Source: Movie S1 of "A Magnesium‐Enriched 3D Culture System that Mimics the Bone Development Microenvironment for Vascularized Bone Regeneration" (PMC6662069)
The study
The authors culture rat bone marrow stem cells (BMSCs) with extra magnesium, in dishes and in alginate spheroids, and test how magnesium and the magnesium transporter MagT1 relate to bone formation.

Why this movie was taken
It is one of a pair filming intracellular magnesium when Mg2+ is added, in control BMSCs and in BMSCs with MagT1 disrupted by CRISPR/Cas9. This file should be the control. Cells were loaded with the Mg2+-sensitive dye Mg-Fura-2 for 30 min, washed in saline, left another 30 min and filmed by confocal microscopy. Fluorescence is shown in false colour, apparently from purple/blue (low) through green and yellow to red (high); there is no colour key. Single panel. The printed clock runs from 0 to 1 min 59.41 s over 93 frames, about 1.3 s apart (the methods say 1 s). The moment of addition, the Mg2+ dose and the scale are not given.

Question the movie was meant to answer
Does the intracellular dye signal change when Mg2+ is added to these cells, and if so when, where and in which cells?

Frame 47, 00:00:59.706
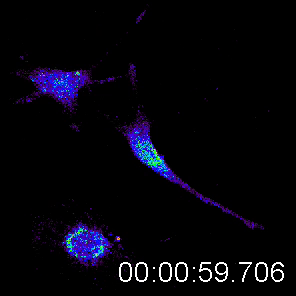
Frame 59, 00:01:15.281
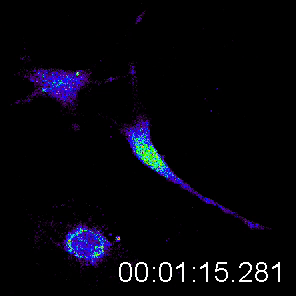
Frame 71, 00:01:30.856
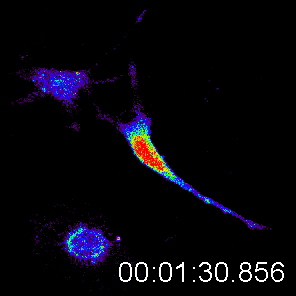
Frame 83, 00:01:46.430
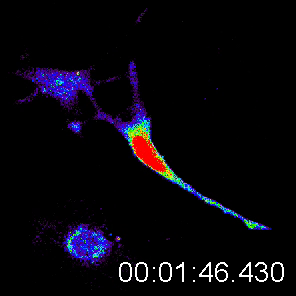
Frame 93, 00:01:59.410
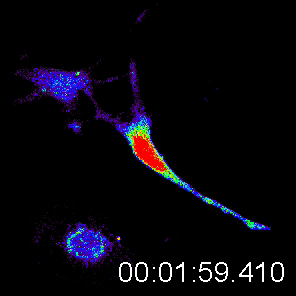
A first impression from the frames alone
The second rise slows as it travels down the process, as diffusion would. Seen: brightening reaches the root at about 80-82 s, the middle at about 84 s, the far stretch at 87-90 s and the extreme tip at 96-99 s, so later stretches take longer. Known: a diffusing front takes time that grows roughly with distance squared, whereas a regenerative wave tends to keep its speed. Inference: judged by eye, the timing fits diffusion from a source in the body better than a constant-speed wave. A falling source, thicker distal cytoplasm or a detection threshold could also delay the tip. It contrasts with the first rise, which showed no ordered front along the same process, so the two rises may enter differently: across the whole surface first, from the body second.

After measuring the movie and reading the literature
Bright front moves outward; slowing not shown
In one of three control stem cells a second brightening moves from the cell body to the tip of its long process in about 15 seconds; it is too sharp at the tip for plain diffusion, but diffusion slowed by ion-binding sites fits almost as well as an active wave, and slowing with distance is not shown.

The question is how the second brightening of one spindle-shaped control cell reaches the end of its long process. The cause cannot be settled from this movie. Only 1 of 3 control cells shows the event, and the ion and the mechanism are untested.

What is seen is an ordered spread. The body steps up at about 80 s, the process follows at about 86 and 91 s, and the tip at 95 s. Two other arms of the same cell also light from the body outward. The neighbouring cells stay flat and the field is steady. The first rise shows no similar order in the outer process, so the contrast between the two rises stands.

The slowing is not established. Arrival times fit distance and distance squared equally well. Low brightness thresholds favour slowing and high ones favour constant speed.

The shape of the front says more. Plain diffusion blurs a front as it delays it, yet the tip switches on as abruptly as the body did, with a width of 2 s. As a positive control, plain diffusion was simulated with the tip's own noise. The measurement then returned widths near 8 s, never under 5 s. Distorting the colour scale does not rescue plain diffusion.

That does not reject every kind of diffusion. If the arriving ion must first fill binding sites, the front stays sharp, and this model brings the tip close to the noise. It needs rapid free diffusion, perhaps too rapid, but the scale is only roughly known. A second rival is a pair of cell-wide rises with different local strengths: the body rises again at 97 s, close to the tip. This fits the tip but not the stretch before it.

I lean towards active or locally amplified spread, at about 40%, over buffered diffusion at about 25% and two cell-wide steps at about 20%. A nearer arm tip lights later than the long one, and the long tip ends brighter than the middle. Both suggest local entry without proving it.

The dye also reports Ca2+, and Mg2+ entry has been described as very slow in another cell type. Ca2+ rises that travel to distal regions are known in human mesenchymal stem cells; what is left as new is a measured front with a magnesium dye. The source paper neither describes nor plots it. The knockout movie has no second rise in 3 cells, but its short processes make it a weak control. A Ca2+ dye, Ca2+-free medium, raw intensities and more cells would decide.

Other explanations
1) Diffusion from the body with saturable binding sites, about 25%. This keeps the first reader's source-in-body idea. For: total misfit over six stretches 7.2-8.0 noise units versus 10.3 for plain diffusion and about 5.9 for free sharp steps; tip 1.04-1.14. Against: free D of 3000-12000 px2/s, about 500-2100 um2/s if the figure scale (about 0.42 um/px, rough) applies; the upper part exceeds the value for free Mg2+ in water (about 700 um2/s, recalled, not looked up). Binding strength is not determined, and two extra parameters were fitted.
2) Two cell-wide steps weighted differently by place, about 20%. For: tip rise lies near the second body step (97.0 s) and a no-delay two-step fit reaches noise there (0.0147 vs 0.0151). Against: fails at 130 px (0.0110 vs 0.0037) and the tip leads by nearly 2 s.
3) Geometry, swelling or focus bringing distal parts into the section, about 8%. For: lit pixels at the tip rise from 39 to 86. Against: stable registration, flat neighbours, brightness also rises.
4) Display floor or red clipping, about 4%. For: linear-versus-quadratic changes with threshold. Against: order survives linear, square-root and thresholds of 0.20-0.30.
5) Plain diffusion at one D, about 3%. For: outward order. Against: tip far too sharp. Tapering was not modelled.

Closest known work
Nearest: PMC4203723 (opened by passages): in human MSCs under prolonged stretch a local Ca2+ rise propagates to the distal region; some cells oscillate and some do not. Same: spread to distal parts of one MSC and cell-to-cell difference. New here: an Mg-dye, Mg2+ addition, sustained rise and a measured front along a process. PMC6045568 (opened): modelled neuronal Ca2+ waves; diffusion with buffers stays local, store release gives constant-speed fronts of constant shape; differs in cell, scale and speed (about 1 um/ms). PMC10717136 (opened): mag-fura-2 in H9c2, slow Mg2+ entry, Ca2+ precautions; no spatial data. PMC1129089 (opened): MagT1 transport; no front in the passages read. PMC6212439 (opened): MagT1/TRPM7 in hMSC, total Mg; no imaging of a front. PMC11970462 (abstract only): TRPM7 Mg2+ influx in muscle stem cells. No report of an Mg-dye front along an MSC process found in nine searches.

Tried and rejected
Rejected: gain change, drift, repeated frames; plain constant-D diffusion with one or two body steps, from the unsaturated root, and with display exponents 0.5-5. An earlier whole-profile comparison was indecisive: all models scored 0.061-0.075 for reasonable D. Delayed copy of the body trace: poor at the tip (0.0268 vs 0.0132). Withdrawn after checking: my first draft's claim that front shape rejects diffusion in general; saturable binding restores it. Linear versus quadratic timing remains undecided.

